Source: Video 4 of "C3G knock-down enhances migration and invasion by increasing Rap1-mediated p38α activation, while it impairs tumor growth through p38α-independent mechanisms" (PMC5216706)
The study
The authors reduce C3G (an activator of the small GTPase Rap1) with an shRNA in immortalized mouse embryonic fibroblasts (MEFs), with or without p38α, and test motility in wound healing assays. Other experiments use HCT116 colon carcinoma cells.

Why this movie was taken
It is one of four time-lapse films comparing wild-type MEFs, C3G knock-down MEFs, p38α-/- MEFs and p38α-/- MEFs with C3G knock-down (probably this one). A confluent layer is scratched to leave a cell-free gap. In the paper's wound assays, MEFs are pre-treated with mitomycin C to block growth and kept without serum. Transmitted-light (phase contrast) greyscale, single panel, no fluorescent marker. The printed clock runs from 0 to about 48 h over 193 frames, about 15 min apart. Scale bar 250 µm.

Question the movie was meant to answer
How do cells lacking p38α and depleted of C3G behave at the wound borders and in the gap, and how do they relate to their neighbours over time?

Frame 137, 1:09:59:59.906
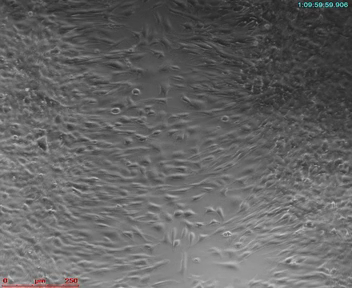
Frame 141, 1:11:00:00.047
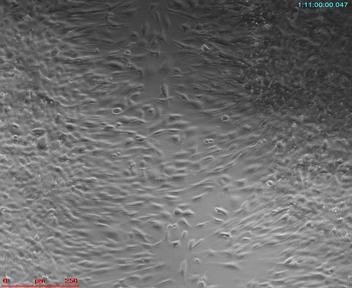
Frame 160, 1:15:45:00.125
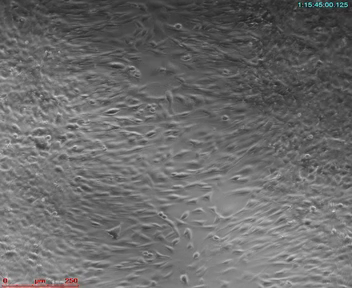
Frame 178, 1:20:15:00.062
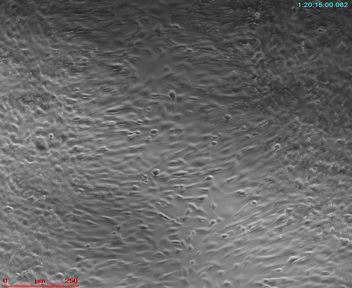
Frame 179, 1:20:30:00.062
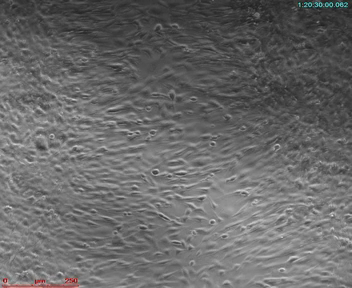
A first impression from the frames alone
The last unfilled pockets sit where cells lie along the gap, possibly orientation defects where two aligned fringes meet. Seen: most spindles lie roughly across the gap, and the two fringes tilt differently as they meet. At the lower midline, and at the lower edge of the upper pocket, some cells lie along the gap or point several ways, and these are the places that stay open. Known: dense fibroblast layers behave like nematics and form half-integer orientation defects where aligned domains meet. Inference: closure may be limited by orientation mismatch between the fringes, so cells stream past the pockets and rarely turn into them. Contact inhibition of locomotion is a cell-level alternative. The notes treat the pockets as slow entry only.

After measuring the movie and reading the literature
Cells turn sideways near late wound gaps
In one film of a healing scratch, cells near the last openings lie less squarely across the gap for a few hours, but the largest opening was there before its cells turned, so there is no good evidence that cell direction kept it open.

What failed first: cells were not tracked, so why they turn is untested, and 0 of 3 openings shows significantly unusual orientation alone at frame 137 (lower p 0.10, upper 0.41, right 0.30). Only the pooled signal is unusual, in 2 of 10 frames tested.

When two fronts of spindle-shaped fibroblasts meet across a scratch, a few openings are left late. The reader saw that cells there lie along the gap and suggested that clashing orientations limit closure. The sight is partly right. Upright cells at the lower midline are plain in frames 125-141. After correcting for lighting that makes round bodies look horizontal, cells around the openings are less cross-aligned than matched sites at frames 130-155 (about 0.1 versus 0.26). This is not so at the end.

The proposed cause is not supported. At the lower opening, the largest, the space was unusually open from frame 87 while its cells still crossed the gap normally; they turned at about frames 115-137, which is the reader's own refuting outcome. It sits where the scratch was widest (278 px against about 200). That is 1 of 3 openings. Against this reading, low crossing order came before the opening at the upper pocket and, weakly, at the right clearing, and 3 of 24 lagged tests favour orientation leading, 1 of 24 the reverse.

Defects do not rescue the idea. They are over-represented near openings (26 of 36, 11.3 expected), but none lie at the upper pocket, and closed companion layers also show an excess at low texture (18 against 10.2 and 23 against 11.8). The most longitudinal place, the top seam, filled more than the upper pocket. In film s003 a longitudinal seam formed while the gap was open and closed soon after. Flow near openings is neither slower nor mostly tangential.

The likeliest account of the lower opening is residual scratch shape, with cells turning in free space or along a free edge; the turning mechanism is inferred. The upper pocket remains unexplained, and a faint flat cell may lie in it.

The source paper's wound passages, Figure 1, Supplemental Figure 2 and supplement text do not treat this. The nearest opened paper, PMC4799373, already shows fibroblasts aligned along a wound edge that still closes. One film per genotype with an assumed label supports no claim about C3G or p38α.

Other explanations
1. Orientation mismatch or defects limit closure (the reader's). For: orientation dip precedes opening at upper, weakly at right (2 of 3); defect excess at lower and right; 3 of 24 lagged tests. Against: order reversed at lower; 0 defects at upper (sigma 10); low-texture defect excess also in closed layers of s002 and s003; top seam and s003 fill; flow round openings is not slower than elsewhere (0.35-0.47 vs 0.30 px/frame at 137) nor mainly tangential (normal 0.25, tangential 0.24), so 'streaming past' is not seen. About 15%, nearly all for the upper pocket.
2. Contact inhibition of locomotion turns opposed cells along the meeting line. Fits upright cells here and in s003, explains orientation rather than opening. About 15%; needs tracked collisions, not done.
3. A very flat, low-contrast cell partly fills the upper pocket: faint patches at frames 100-150. About 10% overall; 352x288 video with compression blocks cannot settle it.
4. Measurement artefact: lighting bias was corrected and the visible s003 seam is recovered (S -0.2 to -0.29), but weak signal in openings adds defects; the defect result is probably partly this.

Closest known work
Nearest: PMC4799373 (opened): fibroblasts at a wound edge in 3D collagen align and move tangentially while cells further back move radially, and the gap closes. Same: edge cells along an opening. Differs: 3D contractile tissue, fibronectin template, no defect analysis. Left as new: only the timing of this in one 2D MEF scratch.
PMC13469578 (opened): model where +1/2 defects precede hole formation in confluent epithelium; cells align along the border after the hole nucleates. Differs: spontaneous rupture, not residual scratch.
PMC10372565 (opened): fibroblast density at imposed +1/-1 defects, attributed to division; ridged substrate.
PMC10019763 (opened): stationary +1/2 defects start crisscross bilayers in myoblasts; no gap closure in passages read.
PMC3773336, PMC4761371, PMC5161303 (abstracts only): contact inhibition of locomotion. PMC7996888 (abstract only): wound tracking.
No paper found in these searches reports defects setting the last unfilled scratch pockets.

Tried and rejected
Uncorrected structure tensor: round bodies read as horizontal. First gap widths disturbed by debris, redone. Fixed openness threshold: nothing counts as open by frame 175, so ranks were used. Earlier claim that defect excess is absent before frame 110: withdrawn in part, since with contrast-normalised data frames 60-84 give 22 vs 11.6 (12 vs 8.1 without); frames 90-108 give 9 vs 6.9 and 5 vs 5.6. Lagged tile test: low power and mixed signs, cannot show absence. Optical flow recovers an imposed 2 px shift (2.00) but may underestimate fast cells at 15 min steps. First flow output was cut off, so rerun.

